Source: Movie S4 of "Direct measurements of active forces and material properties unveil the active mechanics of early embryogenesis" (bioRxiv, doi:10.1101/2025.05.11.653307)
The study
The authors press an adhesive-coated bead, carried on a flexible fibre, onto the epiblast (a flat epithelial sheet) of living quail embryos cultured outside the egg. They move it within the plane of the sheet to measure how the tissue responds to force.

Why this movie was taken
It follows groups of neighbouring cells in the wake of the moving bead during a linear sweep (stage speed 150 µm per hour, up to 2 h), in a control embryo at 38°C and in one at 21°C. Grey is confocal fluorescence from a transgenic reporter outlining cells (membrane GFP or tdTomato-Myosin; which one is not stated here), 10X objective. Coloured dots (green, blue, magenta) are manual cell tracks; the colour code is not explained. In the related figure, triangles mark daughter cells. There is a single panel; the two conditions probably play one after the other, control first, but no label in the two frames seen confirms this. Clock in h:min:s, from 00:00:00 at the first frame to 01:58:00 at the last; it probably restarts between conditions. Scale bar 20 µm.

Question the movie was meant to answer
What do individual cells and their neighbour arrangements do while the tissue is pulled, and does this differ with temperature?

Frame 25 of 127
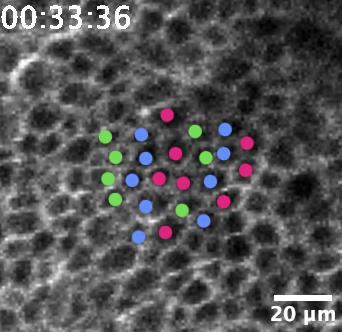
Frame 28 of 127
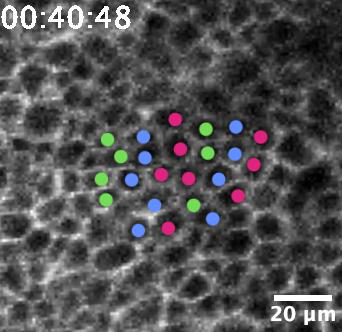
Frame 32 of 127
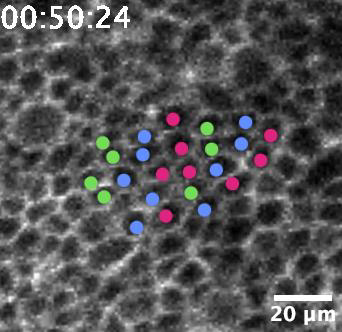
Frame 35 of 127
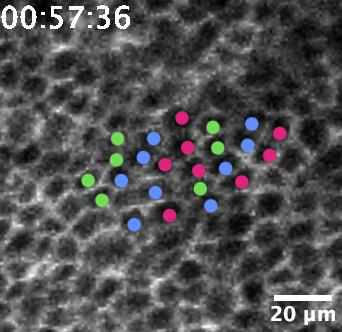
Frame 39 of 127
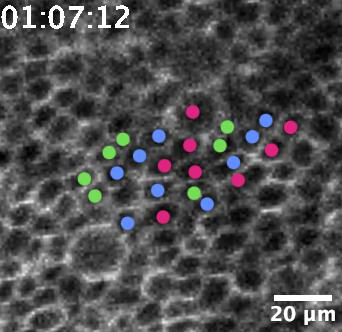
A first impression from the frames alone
Warm cells seem to regain compact shapes while the tissue keeps its stretch. Seen: from about 00:33 to 01:10 many cells below the group are flattened between straight borders along the stretch. By 01:34-01:50 most cells there look compact and near-isotropic, yet the tracked group is still about twice its original length. Inference: cell shape carries the strain first, and exchange and division then convert it into permanent rearrangement so that cells relax. The notes follow cell spacing but not this later shape recovery. In the cold embryo long, straight borders are still present at 01:58, so shape relaxation may be what is lost on cooling. Caveats: the cells below were not tracked and may be different cells at different times, and focal height may have changed.

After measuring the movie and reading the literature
Warm stretched cells round up; cold cells stay long
In one warm quail embryo, cells pulled by a moving bead first lengthened and then became rounder while the tissue stayed stretched, whereas in one cold embryo the cells lengthened with the tissue and showed no rounding during the two hours filmed.

Three tests that this claim needs could not be run: following outlines of the same cells at a fixed depth, stopping the bead in the cold, and counting exchange and division in the cells that round up. There is one embryo per temperature. Some measurements also went against it, and are given below.

What is seen is clear. In the warm embryo, cells below the tracked group become elongated along the pull and then lose that elongation: edge anisotropy goes from 0.03 to 0.33 by f27, stays near 0.25 to f41, and ends at 0.10-0.13. Three of three windows moved with the tissue show the rise and fall, though two overlap. Of two patches followed by eye, one shows cells becoming compact and the other is unclear. The tracked group ends at 2.0 by 0.53 of its original size and does not recoil, so the cells did not round up because the tissue sprang back.

A simple model, in which cell elongation is loaded by the measured shear rate and lost at a constant rate, fits with a time of 20-40 min; without loss, elongation would end at 0.5-0.7, against 0.08-0.15 observed. The model is imperfect: in the fixed window most of the late fall comes before f47, while the tissue was still shearing at 0.44 per hour. An earlier statement that shape recovers mostly after stretching stops is withdrawn.

In the cold embryo elongation only climbs, to 0.29, and fits with almost no loss. Slower pulling alone does not explain this, since the warm rate of loss would hold elongation near 0.05. But the cold tissue was never unloaded, and a difference between embryos is not excluded.

Repeats are weak. In Movie S1 two of two wake windows fall after the stage stops, one clearly and one marginally, with a slower time of 60-130 min; an unstrained window drifts by almost as much, and tissue ahead of the bead does not follow the model. In coarse Movie S3 the control wake does not fall and the hydroxyurea wake does; taken at face value this argues against a need for division, but cells span about 3 pixels.

The paper reports stretched, non-rearranging cold cells and a force relaxation time near 1000 s, and Fig. S3 shows both end states; no passage or figure opened measures shape over time. Stretched Xenopus caps already show shape recovery at held strain within 90 min. New here are the bird embryo, the shear-rate fit and the temperature contrast. Mechanism is untested: exchange, division and junction turnover all remain possible.

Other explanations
1. Different cells enter the window: disfavoured, since windows moved with the tissue give the same fall; not tested cell by cell. Probability 0.05.
2. Elastic recoil: disfavoured; group stretch persists and local shear reverses by no more than 0.04 per h. Probability 0.05.
3. Slow change of focal depth or image texture: sharpness is steady, but there is no z-data, and the far window of Movie S1 drifts by 0.04 unstrained. Probability 0.15.
4. Junction or cortex turnover with fixed neighbours, rather than exchange and division: untested in the cells that round up. Probability 0.35 as main route, given that relaxation is real.
5. Cold differs because it is strained less, more slowly and never unloaded, or because it is another embryo: with the warm tau, 0.1 per h would hold elongation near 0.03-0.07, while 0.20-0.28 is seen, so slow pulling alone fails; embryo-to-embryo difference is not excluded. Probability 0.15.

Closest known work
Nearest: PMC6381790 (opened in passages): Xenopus animal caps on a held stretch; cell elongation returns close to the unstretched profile within 90 min. Same: shape recovery while strain is held. Left as new: an intact bird embryo pulled by a bead, a fit to measured shear rate, and a warm-cold contrast (one embryo each).
PMC7511600 (opened in passages): review; division-linked intercalation may fluidise the avian epiblast, importance called unclear; no imposed stretch in the passages read.
Abstract only: PMC4811803 (strain decomposition method), PMC7613005 (stretched Xenopus epithelium in a vertex model), PMC6131156 (tension and rearrangement in fly wing).
From memory, not found in the searches: Maxwell-liquid shape relaxation in MDCK monolayers; Wyatt 2015 (cited inside PMC6381790).

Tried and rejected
Fixed window alone (material flows through): replaced by moving windows. 'Shape decays mostly once stretching stops', in my first draft: withdrawn, as in the fixed window most of the fall precedes f47. Shape inside the tracked group: dots hide cells and Q is noisy (0.04-0.28). Movie S3: tried for 30 C, 21 C and hydroxyurea; calibration detects imposed stretch, but wake signals are 0.02-0.10, windows move with the bead, and results are mixed (21 C front -0.10 to -0.23 against control -0.06 to -0.11; control wake no fall; hydroxyurea wake falls). Movie S1 controls: the ahead window does not follow the model; the far window drifts. No single-cell segmentation attempted.

